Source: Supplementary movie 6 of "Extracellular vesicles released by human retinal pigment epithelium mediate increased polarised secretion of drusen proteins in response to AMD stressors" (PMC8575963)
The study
The authors grow polarised monolayers of human retinal pigment epithelium (RPE) from retinal organoids made from induced pluripotent stem cells. They collect the extracellular vesicles the cells release on their apical and basal sides, and study vesicle number, size and cargo in normal culture and under cigarette smoke extract, a stressor linked to age-related macular degeneration.

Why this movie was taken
It is a sample recording from the physical characterisation of the isolated vesicles by nanoparticle tracking (NanoSight NS500). Vesicles were isolated from conditioned culture medium by differential centrifugation, and the sample was diluted 1:20 in PBS. A laser lights the liquid and each particle is detected as a point of scattered light; there is no fluorescent marker, and no cells are in view. Software follows the points to estimate particle size and concentration. Single greyscale panel, 240 frames, 640 by 480 pixels. Frame interval, scale, culture age, treatment and side of collection (apical or basal) are not stated for this movie.

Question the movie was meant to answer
How do the isolated particles appear and behave in solution, and how do they differ from one another?

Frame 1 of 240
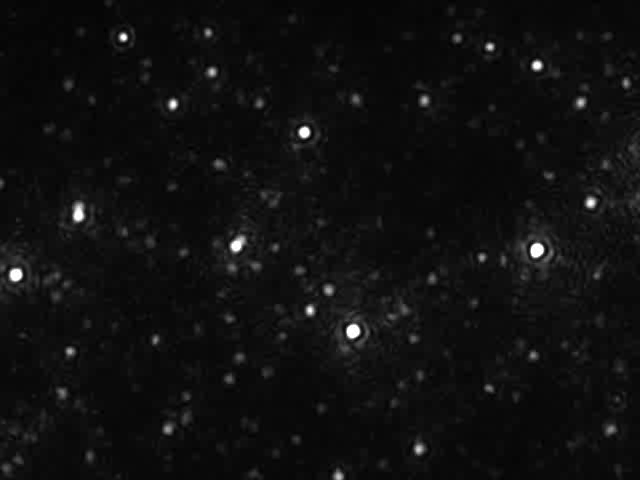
The retinal pigment epithelium sheds membrane-bound vesicles from both its apical face, toward the photoreceptors, and its basal face, toward Bruch's membrane. In cells generally, small vesicles (exosomes) leave when multivesicular bodies fuse with the plasma membrane, while larger ones bud directly from the surface; both carry proteins and RNA. Here the vesicles have been separated from their cells and suspended in PBS, so they have no motor or metabolism to move them. Collisions with water molecules should make them diffuse, small ones faster than large ones, and tracking those displacements is how the instrument will estimate size.

At the start the particles are well dispersed but very unequal: a handful scatter intensely, while many more are faint. Because scattering from particles much smaller than the wavelength rises roughly with the sixth power of diameter, modest size differences could produce this spread, though depth in the laser sheet and composition also matter. The rings around the brightest particles are diffraction, not membrane. Two bright particles at the left and centre-left look double, either vesicles stuck together or neighbours overlapping by chance; shared motion would favour attachment. Light scatter alone cannot distinguish vesicles from co-isolated protein aggregates or lipoproteins.

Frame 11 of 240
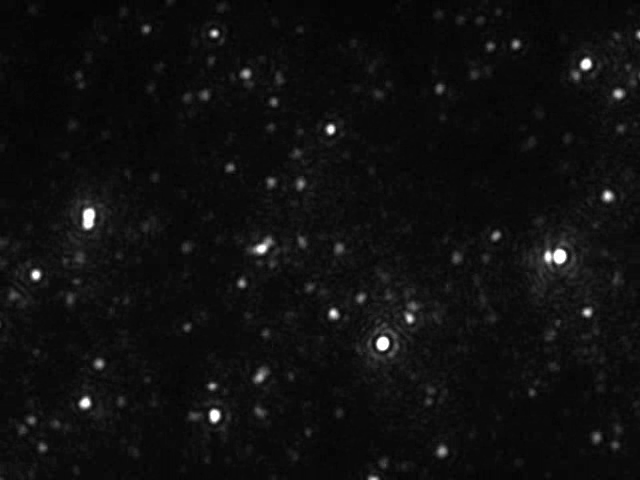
The vesicles are being carried together by the liquid while each also diffuses on its own. Most bright particles have shifted the same way, toward the right, by similar but unequal amounts, which points to bulk flow, probably residual flow in the chamber. Convection from laser heating is a weaker candidate: in another tracking instrument, more laser power moved particles through the depth but did not raise in-plane drift [PMC8478152]. The uneven remainder, with small up-and-down steps, fits Brownian motion. Sizing depends on that remainder, so shared drift must be subtracted. Faint particles are harder to follow from frame to frame, as expected if they are smaller and diffuse in and out of focus.

The left-hand doublet travels as a pair, but its two spots merge, separate and realign, suggesting a rotating or loosely tethered pair, though chance proximity remains possible. The centre-left particle changes outline and brightness repeatedly, as a tumbling, irregular aggregate would. The bright right-hand particle dims and recovers, whereas the central one stays steady. Brightness in a single frame is therefore a poor guide to size; orientation and depth probably contribute.

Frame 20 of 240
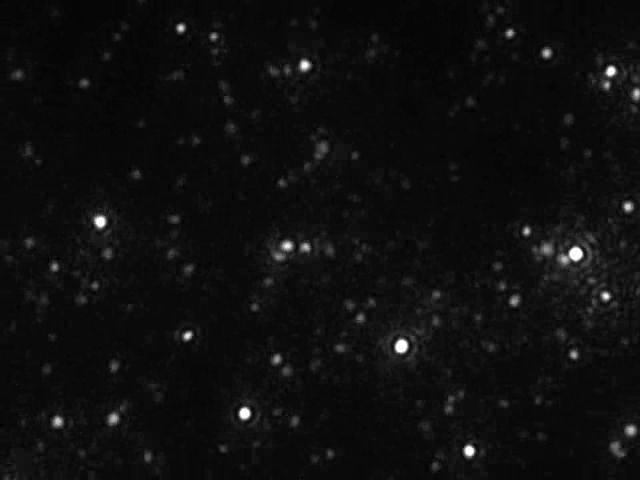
The vesicle suspension keeps drifting rightward while individual particles diffuse through the depth of the observed layer. The bright central, lower-left and right-hand particles have all moved the same way, but the lower-left one went clearly further; Brownian steps, or faster flow at its depth, could explain that difference. Particles also exchange with the visible layer: two near the middle fade over several frames, while one near the top brightens sharply by the end. This is more likely movement through focus or the laser sheet than vesicles rupturing or forming, so a short track need not mean a short-lived vesicle.

The centre-left group opens into at least three spots that keep rearranging and spread wider than before, which weakens my reading of a single tumbling aggregate; it may be independent neighbours or a loose cluster. In the left-hand doublet, the companion dims until one spot remains. It probably left focus or passed into line with its brighter partner, so attachment remains unproven.

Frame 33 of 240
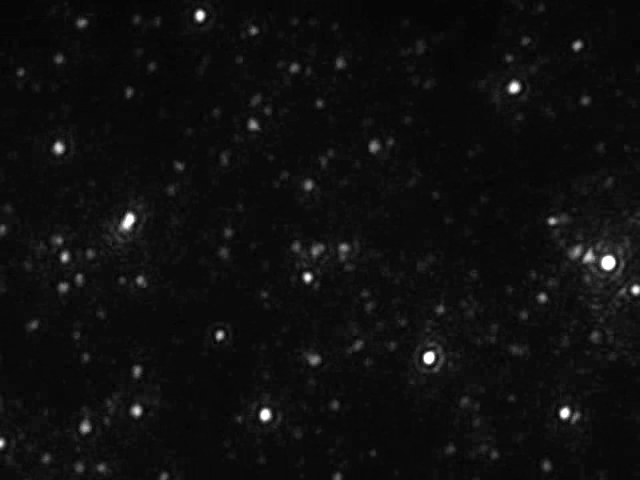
The vesicles still drift rightward together, but the pattern of steps now points more clearly to diffusion. The lower-left particle, which earlier outran the others, covers less ground this time than the central one, and the two advance at different moments. This weakens my suggestion that it sits in faster flow; random thermal steps explain the reversal better.

The left-hand doublet's companion returns, first beside its partner, then below it, then fused into one elongated spot. Staying this close while turning and drifting makes a tumbling, attached pair more likely. The right-hand particle flickers while a short train of fainter spots travels with it, perhaps a loose aggregate or merely neighbours in the same stream. The centre-left group instead ends as several faint, spaced spots, favouring independent particles.

An upper-right particle becomes bright and one near the lower edge fades away, but neither change is smooth. The upper-right one nearly vanishes at frame 27 and is bright a frame later; the other dims and recovers between successive frames on its way down. Reversals this quick are hard to explain by exchange through the observed layer alone, so tumbling or interference between neighbouring scatterers probably adds to it.

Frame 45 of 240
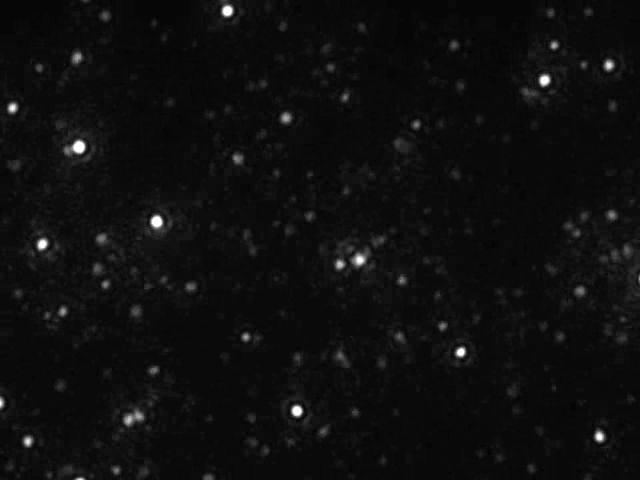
The vesicle suspension keeps turning over as the shared drift carries particles through the illuminated region. The brightest right-hand particle leaves at the downstream edge, while two bright ones enter upstream. The faint spots trailing it rearrange repeatedly and stay visible after it has almost gone, favouring neighbours over a rigid aggregate.

At lower left, a particle apparently drifts up to one that has barely advanced, so a doublet appears without evidence of binding. That makes chance pairing a real alternative for the left-hand doublet too: it now stays a single round spot for most of the interval, weakening my case for a tumbling attached pair. The centre-left group has instead drawn closer and brightened after 45 frames of travelling together, so a loose cluster remains possible.

The central particle, which I had called steady, dims and partly recovers, and the upper-right one fades and returns twice. These reversals fit movement in depth or rotation, not vesicle loss.

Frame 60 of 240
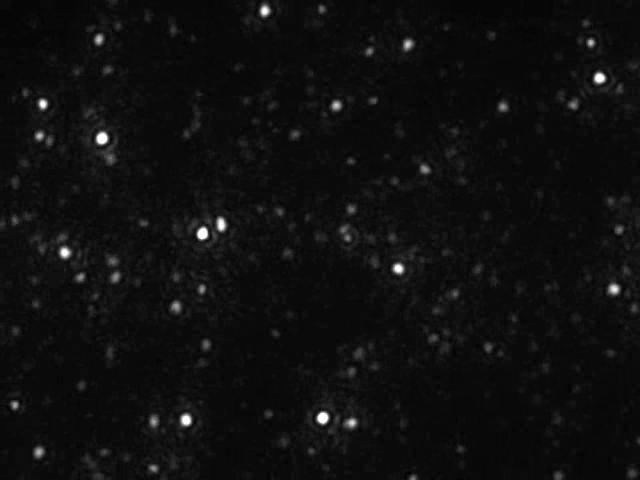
The suspended vesicles mostly move as independent diffusing particles, because apparent partnerships keep forming and dissolving within the shared rightward drift. The lower-left doublet opens into two well-separated particles, the brighter one travelling nearly twice as far, so those two are not firmly attached. In the centre-left group, now mid-field, one bright particle travels on while its partner fades or falls behind, weakening my loose-cluster reading.

The bright member of the left-hand doublet, now left of centre, stays a single spot until about frame 52, then gains a companion on its downstream side that brightens over several frames until it nearly matches. After so long alone, this is probably a new arrival from another depth rather than the old partner or a bud, which further weakens the tethered-pair reading. A second bright particle above it, which brightened into view around frame 30, has its own faint companion that swings from its upstream side to below it; loose association is possible there.

Two particles, one at upper right and one below the middle, repeatedly brighten and dim, while the lower-central one stays steady. Fluctuating laser power would affect all three, so particle-specific depth changes or rotation of asymmetric particles are likelier, though these frames cannot separate them.

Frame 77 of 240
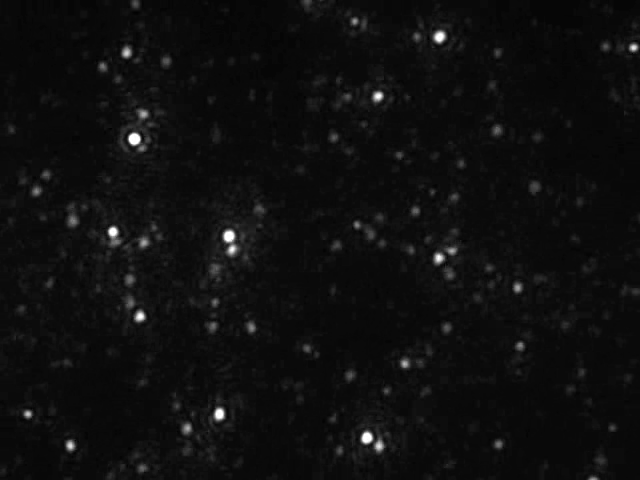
The vesicles keep drifting rightward while diffusion reshuffles their neighbours. The bright particle left of centre, once the brighter half of the left-hand doublet, shows this best: the companion that joined it earlier moves away and dims, while a second appears against it and settles just below. Because one partner replaces another without the bright particle changing noticeably, chance encounters or overlap at different depths explain these pairs better than fusion or budding. The second bright particle above it is now the strongest candidate for attachment: its companion closes in and swings from below to alongside. A further spot above it by the end makes the companion's identity uncertain, so a loose tether is still only possible.

In this recording, faint particles take random steps only about a tenth longer than bright ones, so they are probably somewhat smaller, but brightness separates fast from slow diffusers poorly. The mid-field particle flickers several times among close neighbours, and one near the lower-left corner stays dim for several frames before recovering, while the lower-left and lower-central bright particles remain bright. Changes this uneven fit rotation, interference or movement in depth better than vesicle breakdown.

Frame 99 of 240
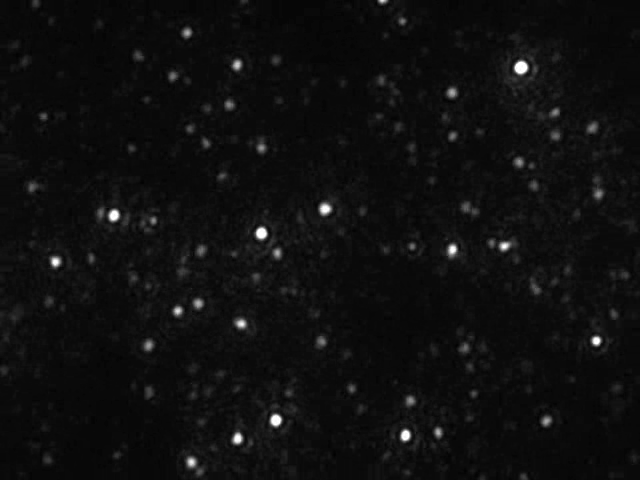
The vesicles keep moving apart within the shared drift, supporting independent diffusion over lasting attachment. The lower-central bright particle loses the companion that nearly touched it, which travels clearly further. The bright particle left of centre also separates from its companion, though they close up briefly on the way. In the pair above it, the companion moves from alongside, through near overlap, to a wider spacing, weakening the tether reading. Its bright member then fades sharply, leaving what are probably the same two particles as faint spots at similar spacing. An abrupt change in depth, orientation or local interference could do this, without vesicle rupture.

Further left, one bright particle fades among its neighbours while a faint one behind it becomes bright, so intensity again does not identify a vesicle.

Several right-side particles, including the very bright upper-right one, advance about twice as far as the left-of-centre and lower-central ones. Uneven flow is not needed for most of this: averaged over all particles, the drift shows no clear gradient across the field here, and random steps of the size seen would spread individual advances by about a quarter of the mean. A long path alone does not indicate a small vesicle.

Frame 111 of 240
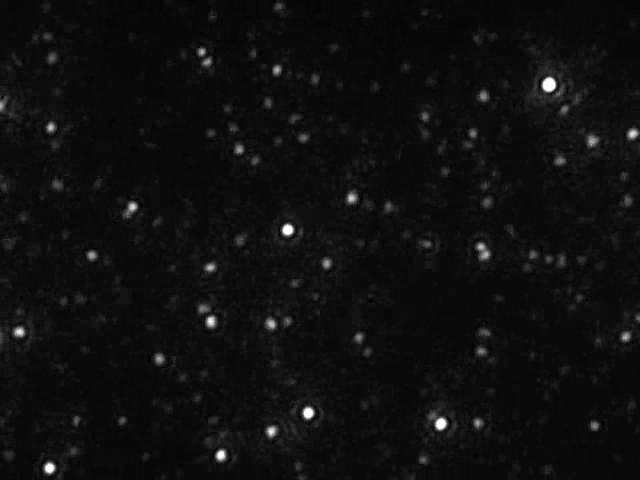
The vesicles move in a nearly uniform flow, with diffusion adding each particle's own steps. The group of bright particles near the lower edge mostly advances with a slight upward shift, while several in the upper right move slightly downward. Gently converging liquid is possible, but tilts this small are close to what independent random steps would give over so short an interval. The very bright upper-right particle now lags its fainter neighbours, so faster flow across the right side is also unsupported.

Neighbours still both part and meet. The bright particle left of centre and its companion roughly double their spacing, whereas two faint particles below them draw together. A lower-left pair instead stays close while turning from side-by-side to stacked, so attachment is possible there, though brief shared travel has misled me before. Right of centre, a bright elongated particle dims, separates into two spots, appears single, then doubles again, probably two particles overlapping or a rotating pair rather than one vesicle dividing.

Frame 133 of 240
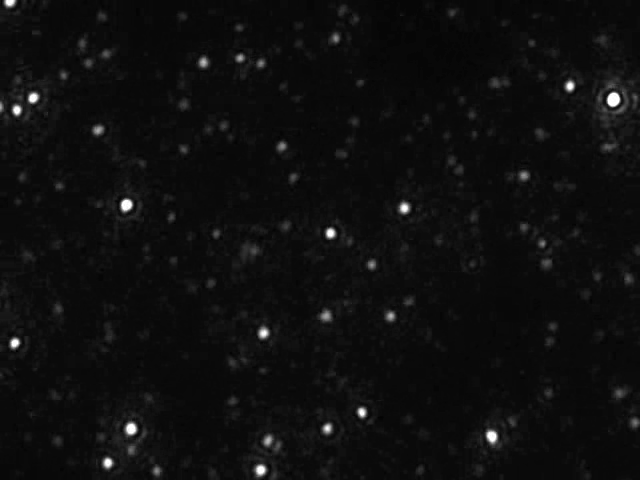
The vesicles keep drifting and diffusing, and this interval shows both fast and slow changes in which ones are visible. Below the middle, the lower member of a faint pair blinks: it is bright and ringed in one frame, faint in the next and bright again, over some ten frames, before fading for longer, while its partner stays much the same. A change in laser power would have affected both, and diffusion through the focal layer would not reverse so quickly, so tumbling or interference between unresolved neighbours is likelier. By contrast, a faint particle at left brightens over about ten frames and stays bright, which does fit slow movement into focus. A lower-left particle also becomes one of the brightest, and a third, between the left edge and the centre, fades for several frames and returns.

Lower-edge particles no longer share an upward course; several end level or lower, weakening the converging-flow possibility. A moderately bright upper-right particle gains on the very bright one, travelling about a third further. Random steps of the observed size could produce that gap, though a faster layer is not excluded. With other vesicles entering upstream, a single frame's bright population is a changing sample, not a fixed size class.

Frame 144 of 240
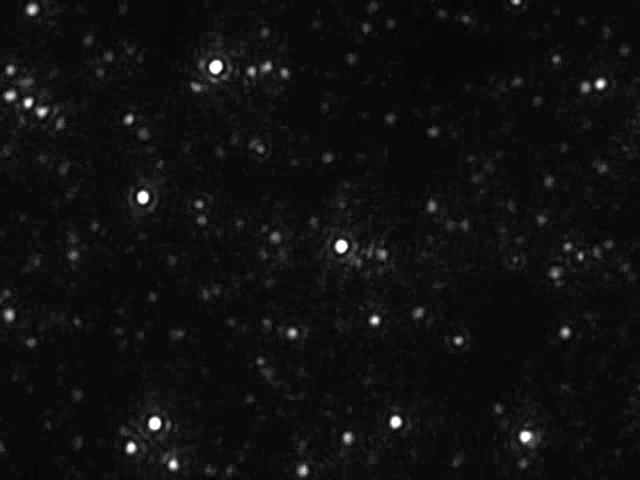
The vesicles keep drifting while scattering from individual particles changes on two time scales. Right of centre, a barely visible particle becomes sharp and ringed by frame 140, but it alternates: dim in the next frame, bright in the one after, almost gone in the next and partly back at the end, while its neighbours do not follow. A particle's random step in one frame is only about a third of its blurred width, so a single smooth passage through focus cannot explain these reversals; tumbling or interference is likelier. At upper left, a modest particle instead rises to one of the brightest and remains so, which fits movement into focus or the laser sheet. A bright one right of centre dims unevenly toward the end, which could be either.

The very bright upper-right particle leaves downstream, slightly outpacing the moderately bright one that had been gaining on it. That reversal favours random steps over my faster-layer alternative. Several particles at the upstream left edge form a row that swings from level to sloping, but their spacing changes, so neighbours or a loose chain are likelier than a rigid aggregate.

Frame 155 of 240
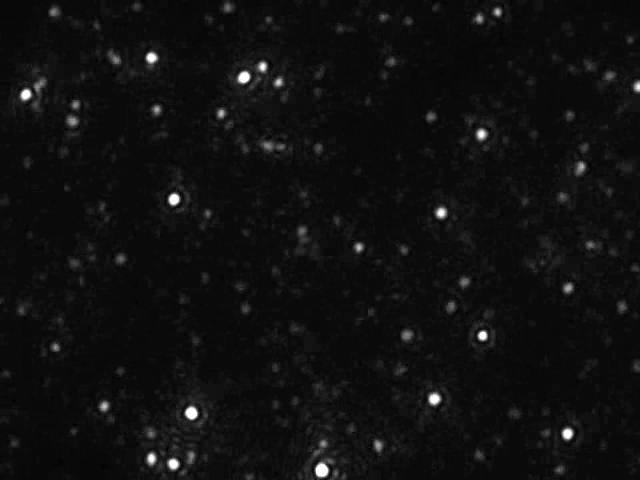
Within the shared rightward drift, the vesicles still take clearly individual paths, as diffusion predicts. Two neighbours right of centre show this best: the upper one travels several times farther than the one below it, which even steps back slightly near the end. Both brighten, so brightness does not predict the distance travelled; uneven flow could add to the difference.

The row at the upstream edge breaks up, weakening my loose-chain suggestion. Near the bright upper-left particle, a line of three fainter neighbours also loses its order: one swings up beside the bright particle while the farthest fades. At lower right, a bright particle dims into two separate spots, then the leading one brightens while the other lags, probably overlapping neighbours parting rather than a vesicle dividing.

The bright particle left of centre dims and recovers while the central one dims only later. Such unsynchronised changes again favour movement in depth or rotation over laser fluctuation.

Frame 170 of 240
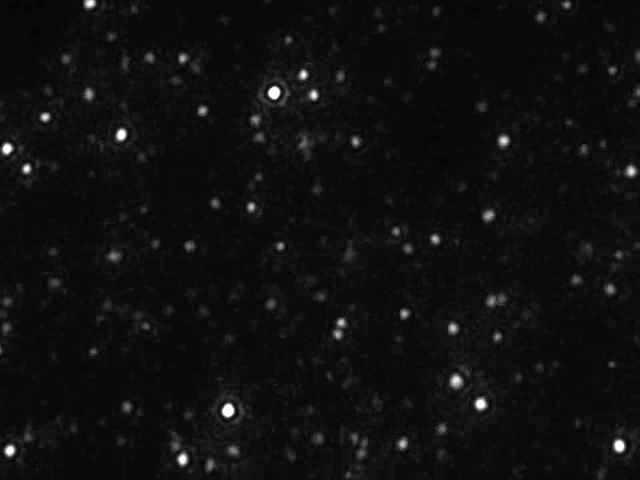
The vesicles keep drifting rightward while diffusion in depth decides which of them scatter strongly enough to stand out. Left of centre, two neighbours show this best: the bright one dims steadily to a faint spot as its weak partner brightens and then outshines it, although their separation barely changes. A fall in laser power would have dimmed both, so opposite movements through focus or the light sheet are likelier, with rotation still possible. Near the lower right, a faint particle becomes bright only in the last few frames, while a ringed one above it fades.

That ringed particle advances only about a third as far as nearby particles. Because its scattering suggests a larger particle, slow diffusion might seem to explain this, but diffusion does not set the drift; opposing random steps or a slower layer are better explanations.

The bright particle at the upper middle keeps its two companions, but their spacing keeps changing, so they look like neighbours rather than a rigid aggregate.

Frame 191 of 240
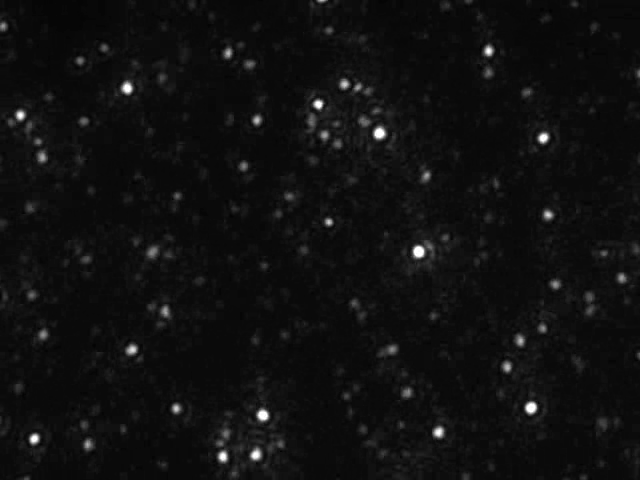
The vesicles keep flickering individually while the whole suspension goes on drifting rightward. Near the lower right, one of two bright neighbours dims, recovers to a sharp, ringed spot, vanishes for a single frame, returns, then drops within one frame to almost nothing, while the other stays bright throughout. The recoveries show that dimming was not destruction, and the steady neighbour argues against laser fluctuation. Losses this abrupt are too quick for diffusion through focus; fringes between the two neighbours show that their scattered light interferes, so interference with an unresolved scatterer, or tumbling, fits better.

Right of centre, a faint, blurred smear sharpens into one of the brightest particles and stays so, probably a strong scatterer moving into focus. A left-side particle instead brightens and dims again within about eight frames. Brief alignment of an asymmetric particle could contribute there, though rapid movement in depth remains possible.

The upper-middle particle loses much of its brightness among more visible faint neighbours, and another beside them becomes bright by the end. Their changing arrangement favours independent particles passing through the same region over one particle fragmenting.

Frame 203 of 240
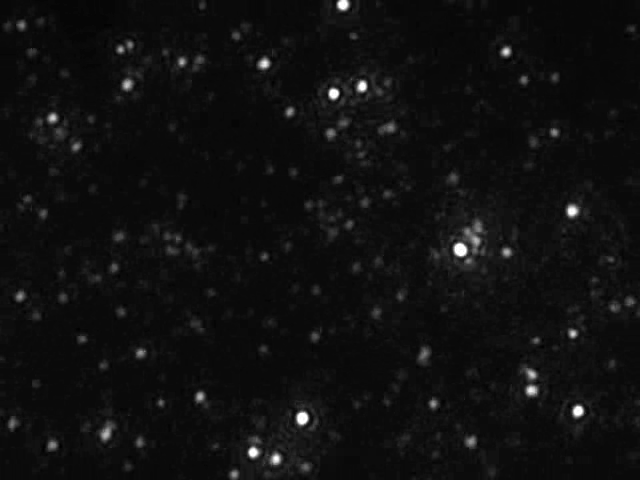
The vesicles keep drifting and diffusing independently, and a close meeting near the lower right ends without fusion. A lower particle gains on the one above it, the two overlap briefly, then stand apart again as two spots.

The brightest right-of-centre particle dims and recovers, while several faint spots become visible beside it. They rearrange for about eight frames without leaving it, so a loose cluster is possible, though neighbours sharing the drift fit as well.

Scattering changes can be abrupt. At the upstream edge a very bright, ringed particle enters, then falls to a modest spot within about two frames, and one left of centre flares and fades. The lower-central particle stays bright, which again argues for changes in depth or orientation rather than laser power.

The upper-left bright particle makes almost no net progress while nearby ones advance. Because it edges forward and back, opposing random steps or slower liquid at its depth are likelier than adhesion to the chamber.

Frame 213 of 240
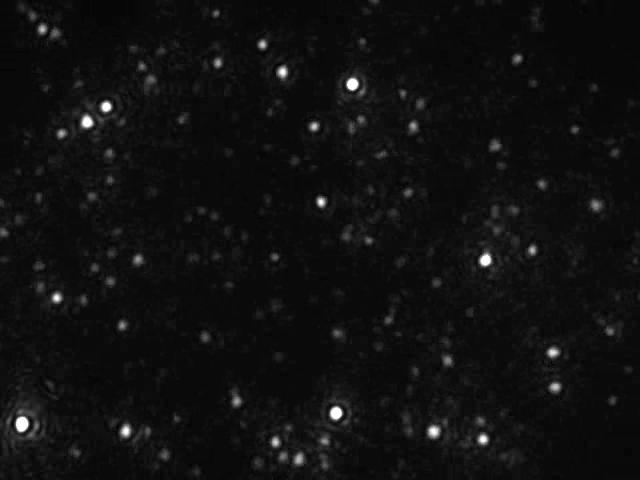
The particle at the upstream edge that had dropped to a modest spot flares, fades and flares again at least twice while hardly moving, ending as a very bright, ringed spot. Rupture would not reverse, and the steady lower-central particle argues against laser fluctuation. Such rapid reversals favour rotation of an asymmetric particle or aggregate more than slow diffusion through focus. In laser light, interference between two unresolved neighbours could also do this.

Diffusion keeps changing spacing within the shared drift. The lower-right pair flickers, then separates to about twice its earlier spacing, supporting my reading of a meeting without attachment. The faint spots beside the bright right-of-centre particle string out and then mostly disperse or fade, weakening the loose-cluster suggestion. Conversely, two bright particles at upper middle close up steadily, touch and end as one ringed spot. Overlap in projection or dimming of one is likelier than membrane fusion, but only a later separation would show that they had stayed distinct.

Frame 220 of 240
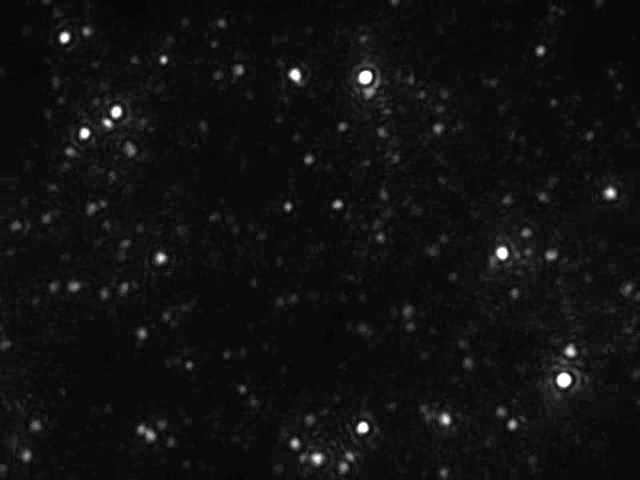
The vesicles keep drifting rightward while individual particles change scattering faster than their positions change. The lower-right pair shows this best: the lower particle flares, dims, flares and dims again before ending very bright and ringed, while the upper one brightens and dims largely out of step. Their spacing widens, then narrows, so they remain two distinct particles, though not rigidly joined. The flaring particle near the upstream edge also fades, returns and fades again as it edges forward.

Frame-to-frame reversals like these make my usual explanation, movement through focus, less convincing for the fastest flickers. Tumbling of asymmetric particles, or interference between unresolved neighbours, is likelier; the lower-central particle again stays bright, arguing against laser power.

The merged upper-middle spot briefly looks elongated sideways, then compact again with a faint companion just below. That suggests overlapping particles rather than fusion, but without a clear separation it remains unproven.

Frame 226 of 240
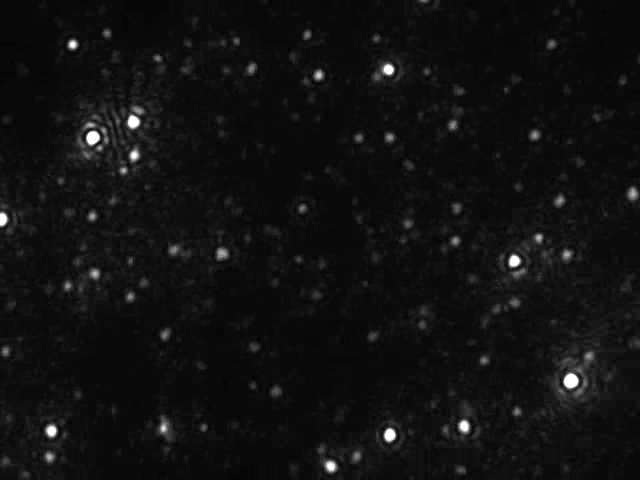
The suspended vesicles still drift rightward, but rapid scattering changes outpace their movement. In the lower-right pair, the lower particle dims, recovers, nearly fades again and ends very bright and ringed while barely advancing. The upper one is often bright when it is dim, and travels further, so their alignment tilts while their spacing stays similar. The lower-left particle also flares twice, yet the lower-central one stays bright. Tumbling of asymmetric particles remains likely. Fringes between two bright upper-left particles show scattered light from neighbours interfering, making interference within unresolved clusters more plausible too.

Near those particles, a small companion closes on its brighter neighbour, stacks against it, then becomes indistinguishable while a fainter particle below brightens. Overlap followed by dimming explains this without membrane fusion. The merged upper-middle spot repeatedly shows a second lobe, which shifts from side to lower side, strengthening overlap or a loose pair over fusion; no wide separation has settled which.

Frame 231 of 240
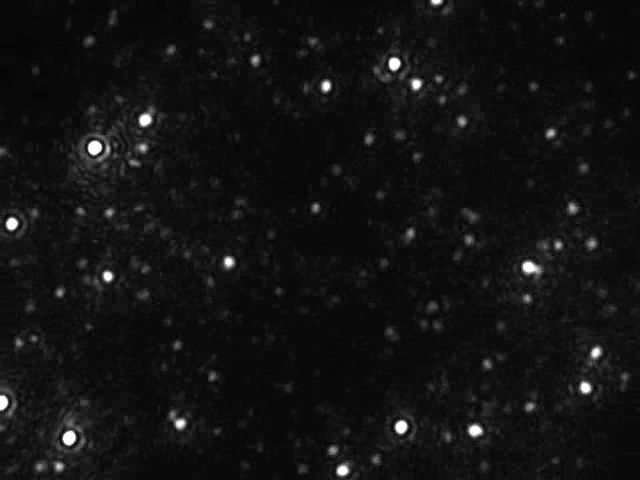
The suspended vesicles show a close meeting coming apart, though not cleanly. The merged upper-middle spot looks almost single at first, then shows a lobe on its lower right, which becomes a distinct bright particle clearly separated from its ringed partner. That could be the separation earlier notes lacked, favouring overlap or loose association over fusion. A fainter lobe persists on the opposite side, however, so more than two particles are present, and the one that separates may not be the one that merged.

The bright right-hand particle has a companion that swings from below to alongside, stands apart briefly and ends nearly merged. Staying close while turning fits a loose or tumbling pair, though it has been watched only briefly.

Scattering still changes faster than position. In the lower-right pair, the lower particle loses its ring abruptly as the upper one brightens, and they trade again later. The bright upper-left particle dips and recovers, and a mid-left one nearly vanishes, then returns brighter, while the lower-central one stays bright. Tumbling or interference between close neighbours therefore remains likelier than rupture.

